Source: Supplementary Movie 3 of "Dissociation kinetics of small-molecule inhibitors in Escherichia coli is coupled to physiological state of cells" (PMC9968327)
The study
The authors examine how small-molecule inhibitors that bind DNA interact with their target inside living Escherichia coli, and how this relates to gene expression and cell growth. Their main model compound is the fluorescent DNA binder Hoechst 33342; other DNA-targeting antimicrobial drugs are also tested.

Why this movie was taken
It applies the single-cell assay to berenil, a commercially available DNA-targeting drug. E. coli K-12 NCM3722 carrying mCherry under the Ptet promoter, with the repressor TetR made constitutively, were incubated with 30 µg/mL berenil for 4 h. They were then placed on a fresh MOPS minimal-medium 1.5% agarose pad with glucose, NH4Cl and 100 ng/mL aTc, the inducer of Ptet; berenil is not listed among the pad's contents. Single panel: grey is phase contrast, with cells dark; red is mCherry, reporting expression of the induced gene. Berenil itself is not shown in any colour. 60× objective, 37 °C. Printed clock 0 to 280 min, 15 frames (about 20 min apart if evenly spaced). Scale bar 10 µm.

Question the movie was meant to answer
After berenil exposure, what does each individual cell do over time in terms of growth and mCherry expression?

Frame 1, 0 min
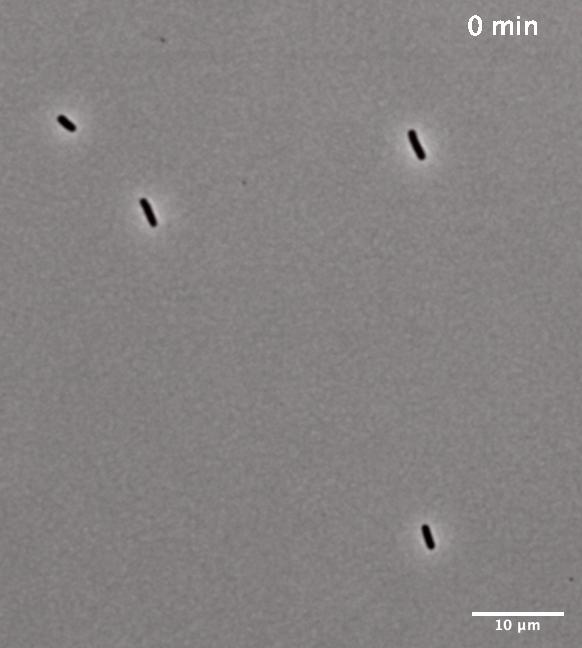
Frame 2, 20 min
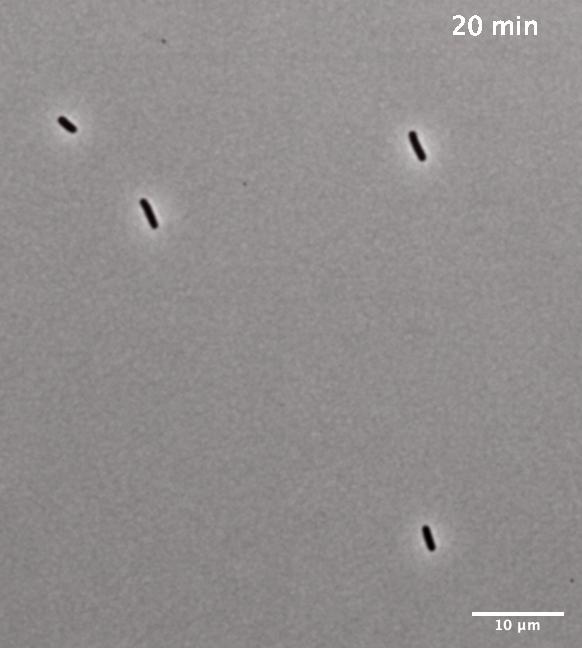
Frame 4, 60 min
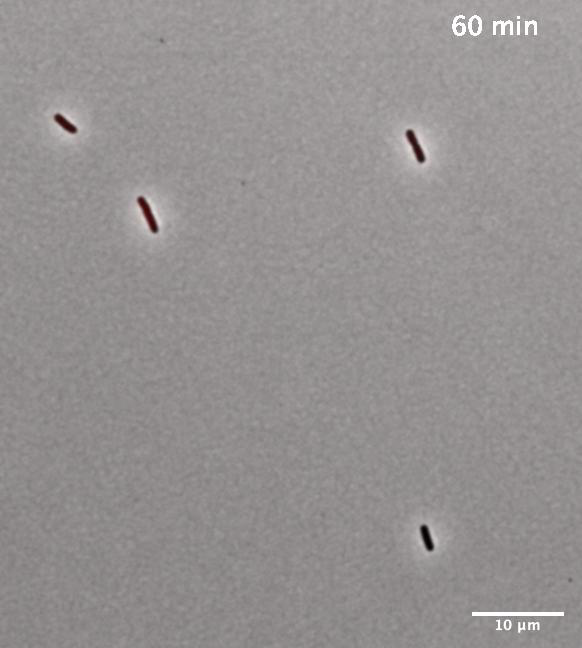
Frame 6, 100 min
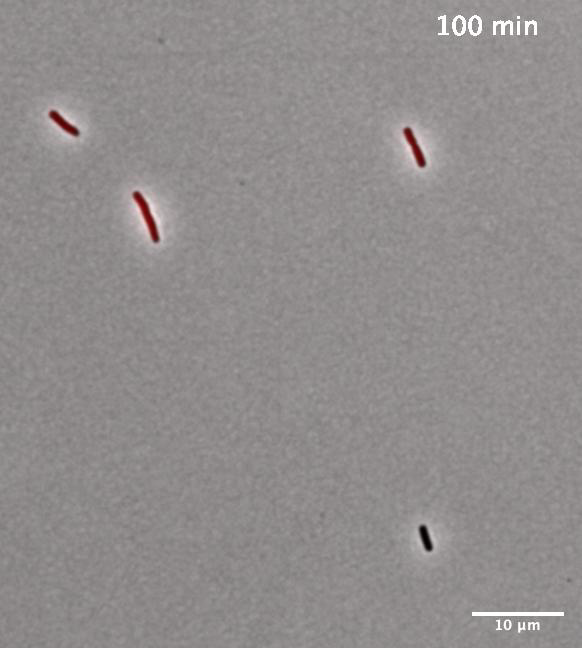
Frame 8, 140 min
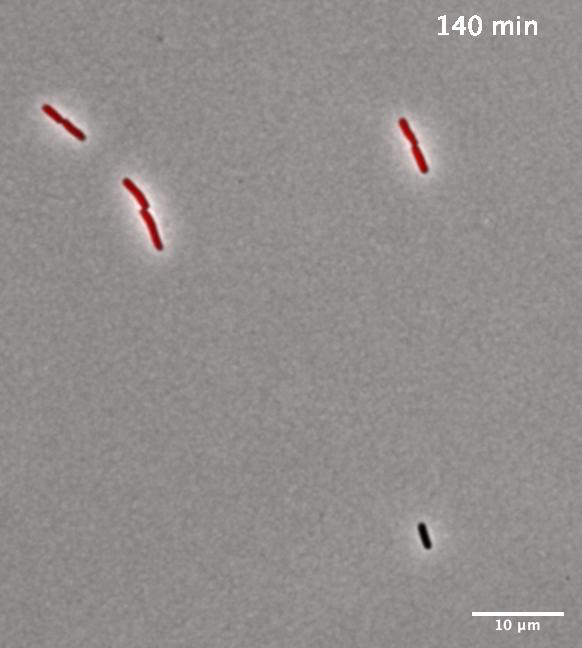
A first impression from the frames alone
Gene expression probably restarts before elongation in the recovering cells. Frames: by 40 min the recovering cells show a first mCherry tint, clearest in the longer cell of the pair, and by 60 min it is clear in all three. Lengths at 20 and 40 min are still within roughly 5-10% of the start. The silent cell has no tint. Established: mCherry fluoresces only after transcription, translation and a maturation step that takes tens of minutes. Inference: the transcripts behind the 40 min signal were probably made in the first 0-20 min, when no cell was measurably growing. This sharpens the summary, which left the order open. If the order holds, growth dilution cannot be the first step out of inhibition. Drug dissociation, efflux or incomplete initial inhibition would have to permit expression first, with dilution reinforcing recovery later.

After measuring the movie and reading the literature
Red reporter output likely leads regrowth slightly
After a DNA-binding drug was withdrawn, all three recovering bacteria showed a red protein by 40 minutes, but only one did so with no measurable lengthening, so expression probably recovers somewhat faster than growth but which one restarts first is not shown.

The tests that would decide this cannot be run: there are no untreated cells on the pad, no measured mCherry maturation, no frames closer than 20 min, and berenil is invisible. What follows is limited to three recovering cells.

The 40 min tint is real in 3 of 3. Red stands 10-17 counts above the silent cell, whose signal never leaves the background offset. Values at 0-20 min are no larger than compression blocks.

The length statement holds for 2 of 3. After correcting for an apparent 3.5% size step that the silent cell also shows, the longer pair cell had gained 11-12% by 40 min and about 4% in length by 20 min. It is also the reddest, which speaks against red preceding growth in that cell. The top-left cell had gained 5-7%, the third none. Red without growth is therefore clean in 1 of 3.

A faint glow on a dark cell is easier to detect than a slow change in size. Simulated cells restarting both processes together, with no maturation delay, show red about 10 min before a 5% size gain; with a 15 min delay the two coincide. So the visual order alone proves little. I then fitted whole curves against a null in which both rates share one time course. Even with no maturation delay the null is worse in 2 of 3 cells (chi-square 12.0 pair, 10.0 third) but not in the top-left (2.9) or in the single recovering netropsin cell (0.6). Fitted leads are 16±5, 11±11, 7±4 and, for netropsin, 7±12 min. These concern half-rise, not first onset, and use assumed errors. A maturation correction would lengthen the lead, but published mCherry values vary too widely to borrow. The Hoechst movie cannot test order.

My reading: expression and growth accelerate together, with reporter synthesis probably recovering somewhat faster. That is ordinary for cells restarting biosynthesis: E. coli leaving stationary phase switch on reporters before biomass rises, and an induced fluorescent protein already serves as a marker of resumption. Only the berenil instance is left as new.

That dilution cannot be first is not established. A 0-12% size gain by 40 min makes it too weak to act alone, but the pair cell was already lengthening. The source paper calls dilution negligible for Hoechst and assigns drug release to transcription; for berenil it says only that two subpopulations were seen and plots no curve. Dissociation, efflux and incomplete inhibition remain untested.

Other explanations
(1) Simultaneous restart plus unequal detection (about 35%): a simulation with one common onset and no maturation delay shows red >5 at 32 min, +5% size at 42 and +10% at 53; with 15 min maturation, red and +5% size both at 42. This can produce the visual impression in the stills. It is not rejected for top-left or the netropsin cell and fits the pair's threshold crossings, but whole-curve fits reject it for pair and third. (2) Never fully stopped: pair cell about 4% longer by 20 min after correction; not excluded for any cell. (3) Transfer or inducer-pad effects: no untreated control; growing Hoechst-treated cells show no lag, so less likely but on another pad. (4) Display or compression artefact: excluded at 40 min by the flat silent cell, not at 0-20 min. (5) Growth dilution as the first step: size gain by 40 min was 0-12%, too small as sole driver, yet 'cannot be first' is not shown for the pair cell.

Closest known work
Nearest: PMC3918108 (Madar 2013, opened, passages): E. coli leaving stationary phase express arabinose-use reporters in 'lag1' without biomass increase. Same: reporter rise before measurable growth. Differs: nutrient lag, population assay, growth-related promoters silent. What is left as new is only the instance: an inducible promoter after berenil, three cells. PMC4822139 (opened, passages): induced GFP marks resuming cells, before a second protein is diluted by division; no DNA drug. PMC6217170 (opened, passages): protein and DNA synthesis in non-dividing cells fed glucose pulses. PMC3796512 (opened, passages): mCherry maturation 59-78 min in its strains, highly variable, so no borrowed correction is safe. PMC9968327 (source, opened). Searches in checks (titles and openings only) showed no report of this order after berenil.

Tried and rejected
Against my reading: pair thresholds crossed together (23 vs 24 min); top-left null not rejected (2.9) and netropsin null not rejected (0.6) without maturation delay; third-cell bootstrap lead 11±11 min and netropsin 7±12; the reddest cell at 40 min is the one that grew most.
Rejected approaches: frames 1-2 red as onset (compression blocks); lengths without silent-cell correction (silent cell 'lengthens' about 4%); Hoechst microcolony as order test (already growing, slightly red at frame 1). Netropsin non-growing cells are not clean negatives: raw core red 3.8-5.1 rises to 12-14 at 180 min and falls to 7-8; weak expression without growth, autofluorescence or compression cannot be told apart without uninduced cells. 
Not run because impossible here: finer sampling, untreated cells on the same pad, measured maturation, drug level per cell. Movies 4 and 5 not opened: their captions describe Hoechst only.

